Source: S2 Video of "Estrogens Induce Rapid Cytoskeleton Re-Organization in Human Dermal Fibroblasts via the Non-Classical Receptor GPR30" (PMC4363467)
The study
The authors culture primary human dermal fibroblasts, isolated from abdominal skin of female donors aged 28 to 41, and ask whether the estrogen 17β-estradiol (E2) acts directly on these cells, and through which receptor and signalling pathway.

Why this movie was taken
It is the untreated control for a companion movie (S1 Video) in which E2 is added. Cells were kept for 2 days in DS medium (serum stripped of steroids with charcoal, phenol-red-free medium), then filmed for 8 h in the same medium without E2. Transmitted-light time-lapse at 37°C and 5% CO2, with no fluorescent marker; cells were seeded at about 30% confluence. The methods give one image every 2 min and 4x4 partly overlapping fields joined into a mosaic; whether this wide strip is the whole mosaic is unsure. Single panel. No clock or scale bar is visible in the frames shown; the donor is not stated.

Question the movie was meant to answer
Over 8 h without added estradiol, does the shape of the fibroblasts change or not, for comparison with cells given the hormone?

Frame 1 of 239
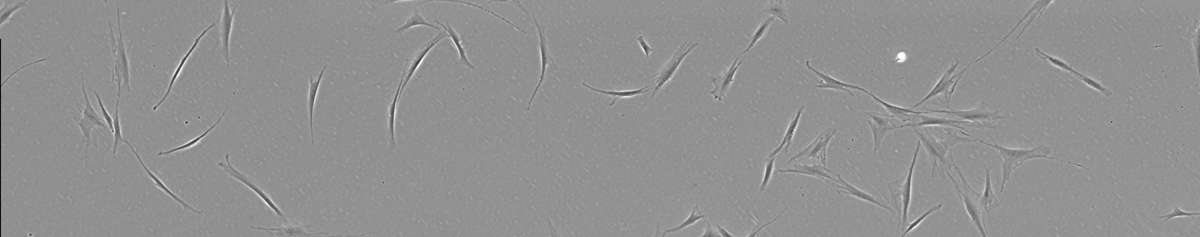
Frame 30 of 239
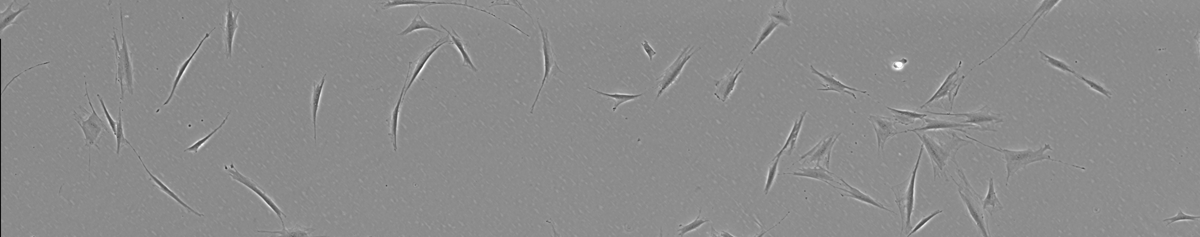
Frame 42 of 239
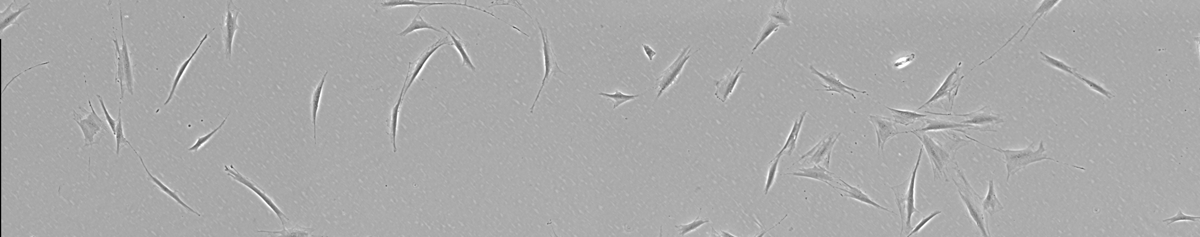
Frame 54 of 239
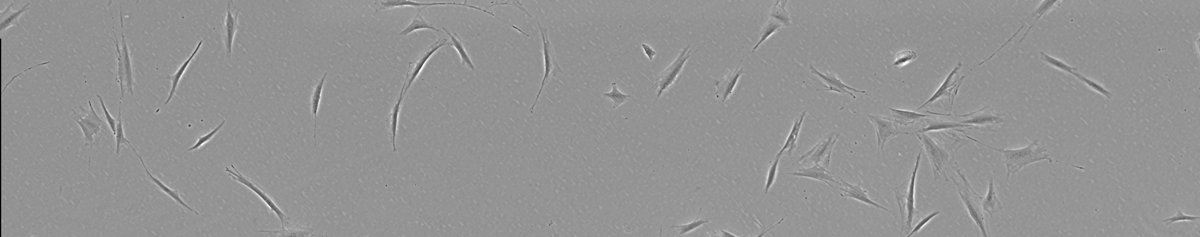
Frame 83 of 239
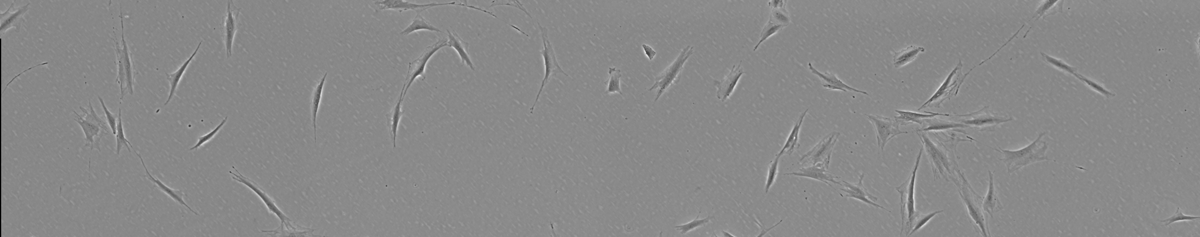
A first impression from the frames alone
The untreated population shortens early and then re-extends, so the control has its own time course. Seen: several cells that do not touch each other release tips in the first 20 min, and others do so over the next 1-2 h. Many cells later rebuild processes. The notes put summed process length about 15% lower, then back at its starting level by about frame 190, while the hormone movie stays within about 4% of its start. Inference: a shared trigger such as medium handling, cooling, rewarming or light may raise actomyosin contractility or weaken adhesions across the dish, followed by slow recovery. Estradiol could also blunt such a dip rather than lengthen cells; on that reading the hormone protects processes. One field per condition and different cell densities leave this open.

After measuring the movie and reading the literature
Cells in the control film shorten, then re-extend
In the one film labelled as the no-hormone control, most skin fibroblasts (16 of 25 picked automatically) became shorter by about two hours and average length later returned, so this control is not static, but one film cannot show why.

Whether the trigger is shared, and whether hormone matters, cannot be tested: there is one untreated film and one hormone film, and no vehicle or inhibitor film. What can be tested is whether the control is static. It is not, though the change is smaller than my hand-drawn measurement suggested.

With cells chosen automatically at frame 8, 16 of 25 in S2 are more than 5% shorter at frames 60-80 and 3 are longer; mean length is 0.90 of start (p=0.017). By frames 90-120 the mean is 0.98 and not significant, and by frames 212-235 it is 1.09. Territories that I drew, not blinded, give a deeper dip: 0.82, 11 of 14 shorter, at all four thresholds 0.78-0.83. Total process length falls to 0.91, or to only 0.96 with one setting. A few tips release in the first 20 min, but most loss accumulates over two hours and is staggered.

Focus deserves caution. Blurring a frame by 1 px alone shortens cells to 0.86. Fixed dots, however, become darker during the dip, opposite to defocus, and individual tips move far across the substrate.

The hormone film shows no sustained dip: at frames 60-80, 3 of 13 automatic cells are shorter and 8 longer. But 7 of 16 are shorter at frames 24-36, and the films differ significantly in only one of five windows. I therefore withdraw the stronger statement that the films run opposite to the paper. It remains true that the text credits S1 with a rapid, synchronous shape change relative to S2, and that I do not measure one in S1. Exchanged files would explain this (20%), but S2's axis ratio changes inconsistently and its tip number not significantly, and S1 carries more early floating debris.

The best account, at 40%, is ordinary asynchronous retraction and re-extension of motile fibroblasts, caught out of balance in one field. A handling or temperature transient is 30%; both films settle by 2-3 px at the start, yet only S2 dips for long. Contractility, adhesion and hormone protection are untested.

The paper does not plot either film, and Fig 1b has no time-matched untreated series; DS endpoint arms sit at about 6-7. Contraction of fibroblasts by LPA or S1P is well known. What is left is a modest caution: a zero-hour control is not a substitute for a vehicle time course.

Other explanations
1) Handling, temperature, medium or light transient in a true control, about 30% (the reader's reading).
For: starts at film onset; stage settles over the first ~10 frames.
Against: S1 settles similarly without a sustained dip, although its brief 7/16 shortening at frames 24-36 leaves a small shared transient possible.

2) Video files or captions exchanged, about 20%.
For: the text says S1 (E2) changes shape rapidly compared with S2, yet shortening is clearer in S2 and S1 lengthens. Fig 1b's ratio falls from 15 min to a low near 4 h; DS endpoints stay at about 6-7.
Against: explicit captions; no correction found; S1 has more early floating debris (7.4 vs 3.0 per frame), as if just pipetted, but it is denser; S2's ratio change is inconsistent (end p=0.24-0.26), the a check median ratio is nearly flat (5.99, 5.41, 5.83, 5.91), and Fig 1b stays low at 8-24 h while S2 recovers length.

3) Focus/segmentation artefact as the main cause, about 6%.
For: sigma 1 blur alone gives 0.86.
Against: darker fixed dots and visible tip movement.

4) E2 blunts a dip, about 4%.
For: dip clearer in S2.
Against: quantified figures report E2 lowering the ratio; no vehicle film.

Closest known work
PMC4363467 (source, opened): same cells; reports E2 lowering the long/short ratio. Left over: the control film's own length dip, unreported there.
PMC8191289 (passages opened): LPA-induced fibroblast contraction, matrices scored at 30 min. Same kind of shortening; differs in having an added lipid and, in the passages read, no 8 h recovery.
PMC8792430 (passages opened): S1P contraction assay at 30 min against DMSO; same readout family, agonist-driven.
PMC10881163 (abstract opening seen in search only): fibroblasts make irregular, abrupt tail retractions; ordinary basis for the leading explanation.
Searches on handling, temperature, light and medium change found no matching time course; they cover titles and abstracts of open papers only.

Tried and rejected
- My first, hand-drawn effect size (0.82; 0/14 longer): kept as secondary because automatic selection gives 0.90 and 3/25 longer.
- 'Re-extending cells become multipolar': dropped as a population claim, tip counts unchanged.
- Label swap as leading explanation: lowered from 40% to 20% because the ratio change is inconsistent and early S1/S2 lengths do not differ (p=0.90).
- Connected-component axis ratio: fragments and merges, median nearly flat.
- First skeleton traced halos; repeated on dark signal.
- Floating debris as a sign of which dish was pipetted: confounded by density.
- Contrast-only simulation: 0.98-1.03 in S2, too small.

